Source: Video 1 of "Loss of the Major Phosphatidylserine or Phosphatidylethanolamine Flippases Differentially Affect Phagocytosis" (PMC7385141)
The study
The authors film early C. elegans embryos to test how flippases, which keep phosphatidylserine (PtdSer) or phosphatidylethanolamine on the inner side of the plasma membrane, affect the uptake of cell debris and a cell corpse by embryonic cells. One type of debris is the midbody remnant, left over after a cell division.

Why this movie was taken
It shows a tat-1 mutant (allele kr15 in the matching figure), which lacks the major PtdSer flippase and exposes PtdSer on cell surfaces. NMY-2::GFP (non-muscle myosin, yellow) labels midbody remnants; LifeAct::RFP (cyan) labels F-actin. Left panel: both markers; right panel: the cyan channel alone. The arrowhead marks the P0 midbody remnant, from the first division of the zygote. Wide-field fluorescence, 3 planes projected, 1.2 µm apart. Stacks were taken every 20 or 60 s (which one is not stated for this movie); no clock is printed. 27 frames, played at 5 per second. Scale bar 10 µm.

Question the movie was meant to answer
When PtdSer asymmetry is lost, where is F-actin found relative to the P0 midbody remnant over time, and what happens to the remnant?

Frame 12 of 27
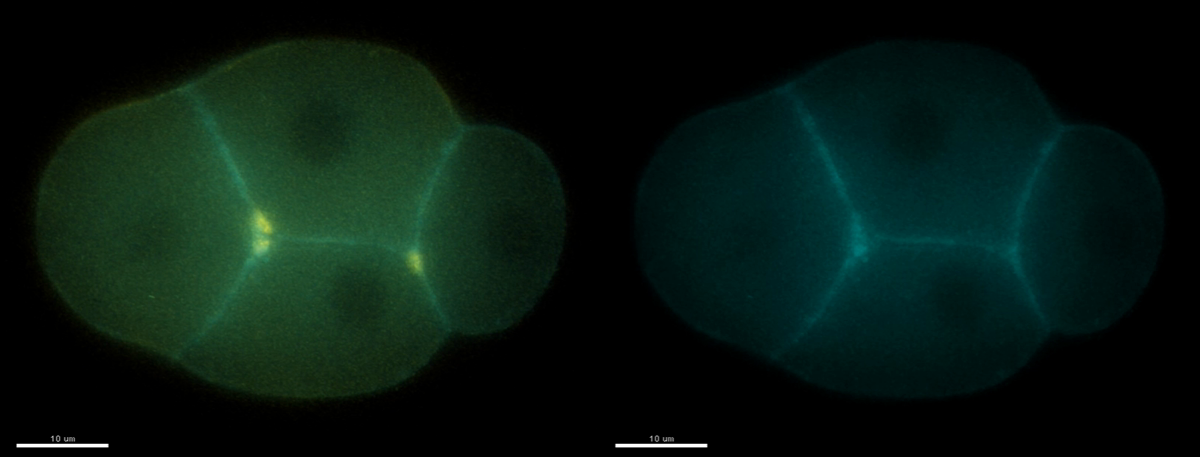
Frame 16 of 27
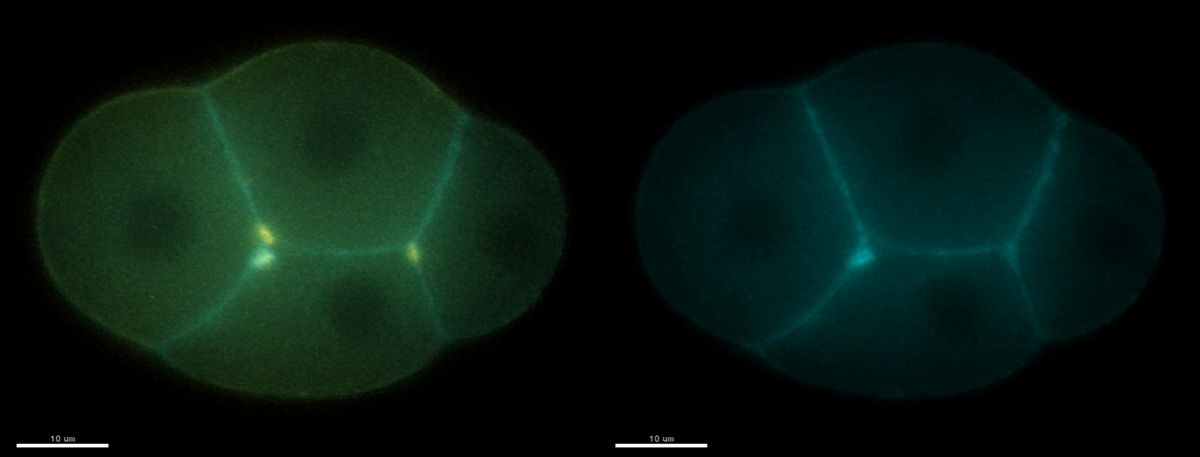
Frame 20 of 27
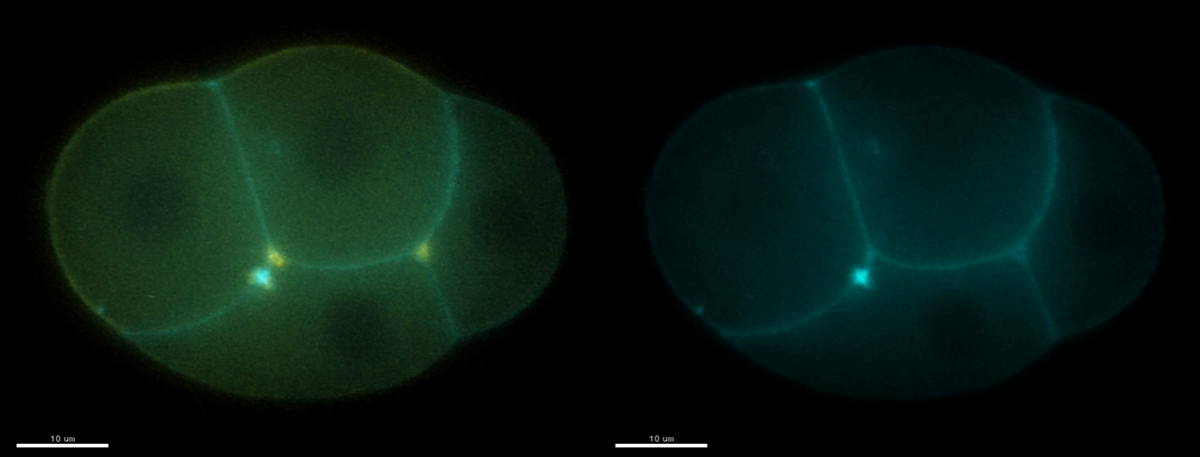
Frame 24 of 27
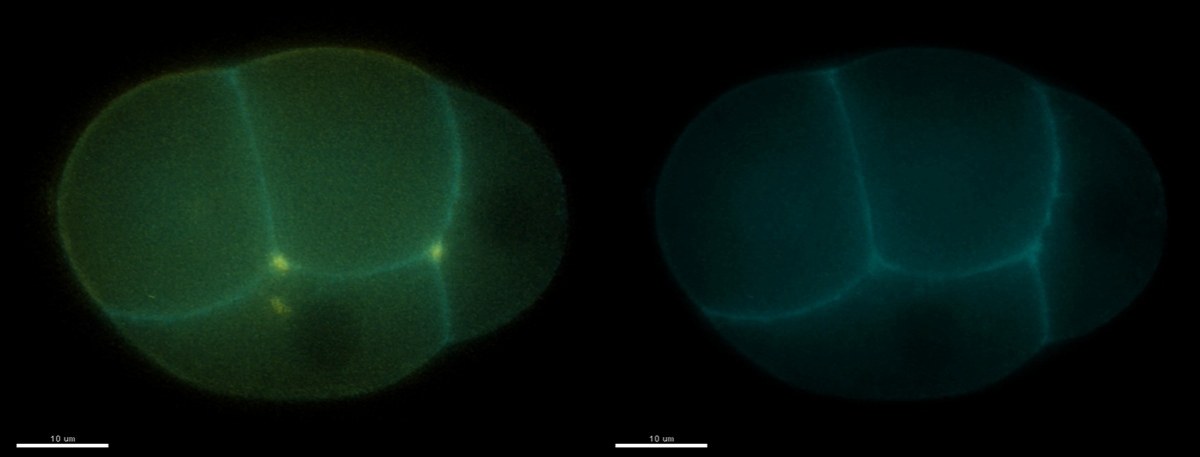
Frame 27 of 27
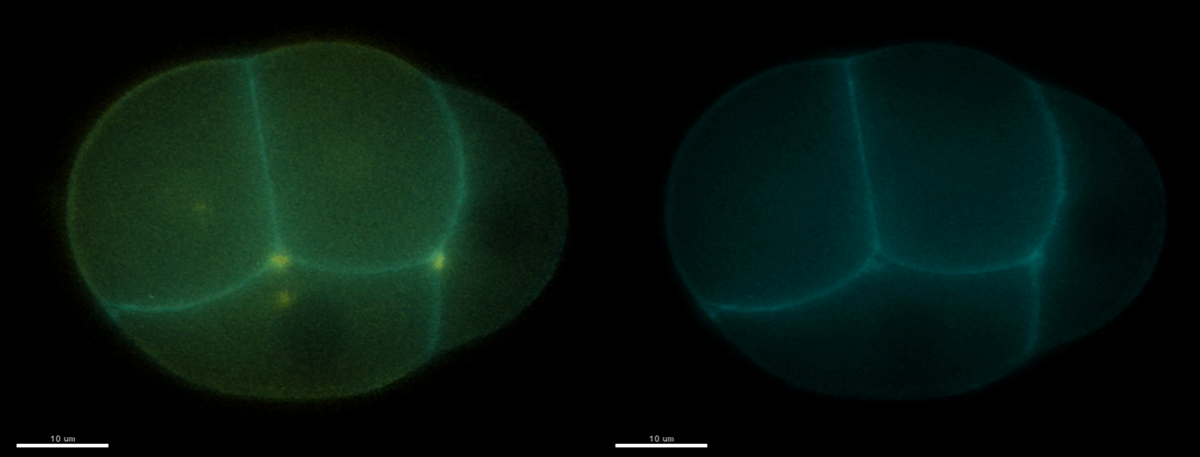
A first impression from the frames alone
One remnant is torn apart and shared between two neighbouring cells. Seen: the single NMY-2 focus becomes two lobes on opposite sides of the contact. They separate over about three frames, and NMY-2 pieces then lie within ABa and within EMS. Known: in wild type this remnant normally goes to EMS alone. Inference: both cells engaged one target, as if competing, and neither could take it whole. An alternative is that the remnant was still tethered to both cells by incomplete abscission and was pulled apart as they changed shape. The split axis crosses the old AB–P1 interface, so it would also run along the original midbody axis. One mutant movie cannot assign cause.

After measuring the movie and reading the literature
Two cells each take part of one remnant
In this mutant worm embryo, a leftover from the first cell division becomes two-lobed, is coated with actin and ends up in pieces on the two sides of a cell contact, as the source paper already reports and counts.

When an embryonic cell divides it leaves a midbody remnant between the daughters. In C. elegans the remnant of the first division is mostly eaten by EMS. The first reader saw it shared between two cells in a tat-1 mutant. That is right, and it is what the movie was published to show.

What has not been tested should come first. The movie carries no membrane marker, no abscission reporter and no measure of force. Sealed uptake, a cut tether and 'competition' are therefore inferences.

What is seen: the arrowed remnant is one NMY-2 focus until frame 19 and bilobed in frame 20. Its lobes part to 5.9 µm in frame 23, with pieces 20 to 34 noise SDs above background on the two sides of the contact. About three quarters of the signal is recovered. F-actin rises fourfold from frame 19 to 21 and is nearly gone in frame 23. Cyan saturation and compression stripes distort frames 21-22, but frames 20 and 23 carry the result. The same happens in Video 2 with ZEN-4, so in 2 of 2 tat-1 movies, both chosen examples. The tat-5 remnant stays whole to the end.

The best explanation is two opposed phagocytic events on one released remnant. Control P0 midbodies are cut free on both sides before uptake, which argues against a tether, but this was not tested in tat-1. The split axis fits either.

The paper counts it. Two-cell uptake reads as about 13 of 26 tat-1 against 2 of 33 controls, and 10 of 19 against 3 of 20 with ZEN-4. The mutant therefore raises the frequency of something that also happens in controls, and about half of mutants do not show it. EMS uptake does not fall in tat-1, while AB uptake rises and drops again when PtdSer synthesis is reduced. That fits an added eater better than a lost contest. Figure 1B shows this embryo and Figure 4G draws the model.

One side point remains. The ABa piece may move 5 to 7 µm inward soon after the split in both embryos, but its identity is uncertain: Video 2 holds another spot in ABa and the Video 1 spot is dim. The finding is real and already published by its own authors, so interest is low.

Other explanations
1. Incomplete abscission; a tethered remnant is pulled apart (about 6%). For: the split crosses the old AB-P1 interface, though opposed cups predict the same. Against: control P0 midbodies are protected from degradation and free on the surface in engulfment mutants; actin surges at the split; pssy-1 RNAi lowers AB uptake. P0 abscission in tat-1 untested.
2. ABa pieces are unrelated NMY-2 structures (about 3%). For: Video 2 does contain an unrelated faint spot inside ABa from frame 2 to 13, so such spots exist. Against: continuous bilobing in frames 20-23, and in Video 2 the piece and that spot are separate in frames 10-13.
3. Saturation or compression makes a false split (about 1%). Real in frames 21-22, but frame 23 and Video 2 do not depend on it.
4. Wild-type behaviour with no tat-1 effect (about 2%). Two-cell uptake occurs in about 5 of 53 controls against about 23 of 45 tat-1 embryos, adding the two bar readings.

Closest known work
PMC7385141 (source, opened): same movie, event, counts and interpretation. Nothing of the main finding is left as new; 'competition' is an added word without a test.
PMC5087666 (Fazeli 2016, opened at passages): nearest independent paper opened. Same: P0 remnant, double-sided release, actin-driven uptake. Differs: no tat-1, uptake by a daughter cell.
PMC9536838 (not opened; abstract): germ-cell lobes cannibalised by neighbours; different target.
PMC8079151 (not opened; abstract): glia engulf neuron endings with TAT-1 involved; one engulfing cell.
König 2017, cited for tubulation, was not found.

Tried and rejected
A first shape script returned nothing; rerun with a changed mask, whose axis before frame 19 is unreliable because it can catch the AB remnant. Fixed-disc lobe sums include unequal background and were replaced by local sums. The split axis cannot separate opposed cups from a tether. My first report took the Video 2 inward spot as clear; a check found a competing spot, so that claim is lowered. The frame-1 row of a check is the drawn arrowhead and is ignored. Searches on shared targets and phagosome transport found no closer match.

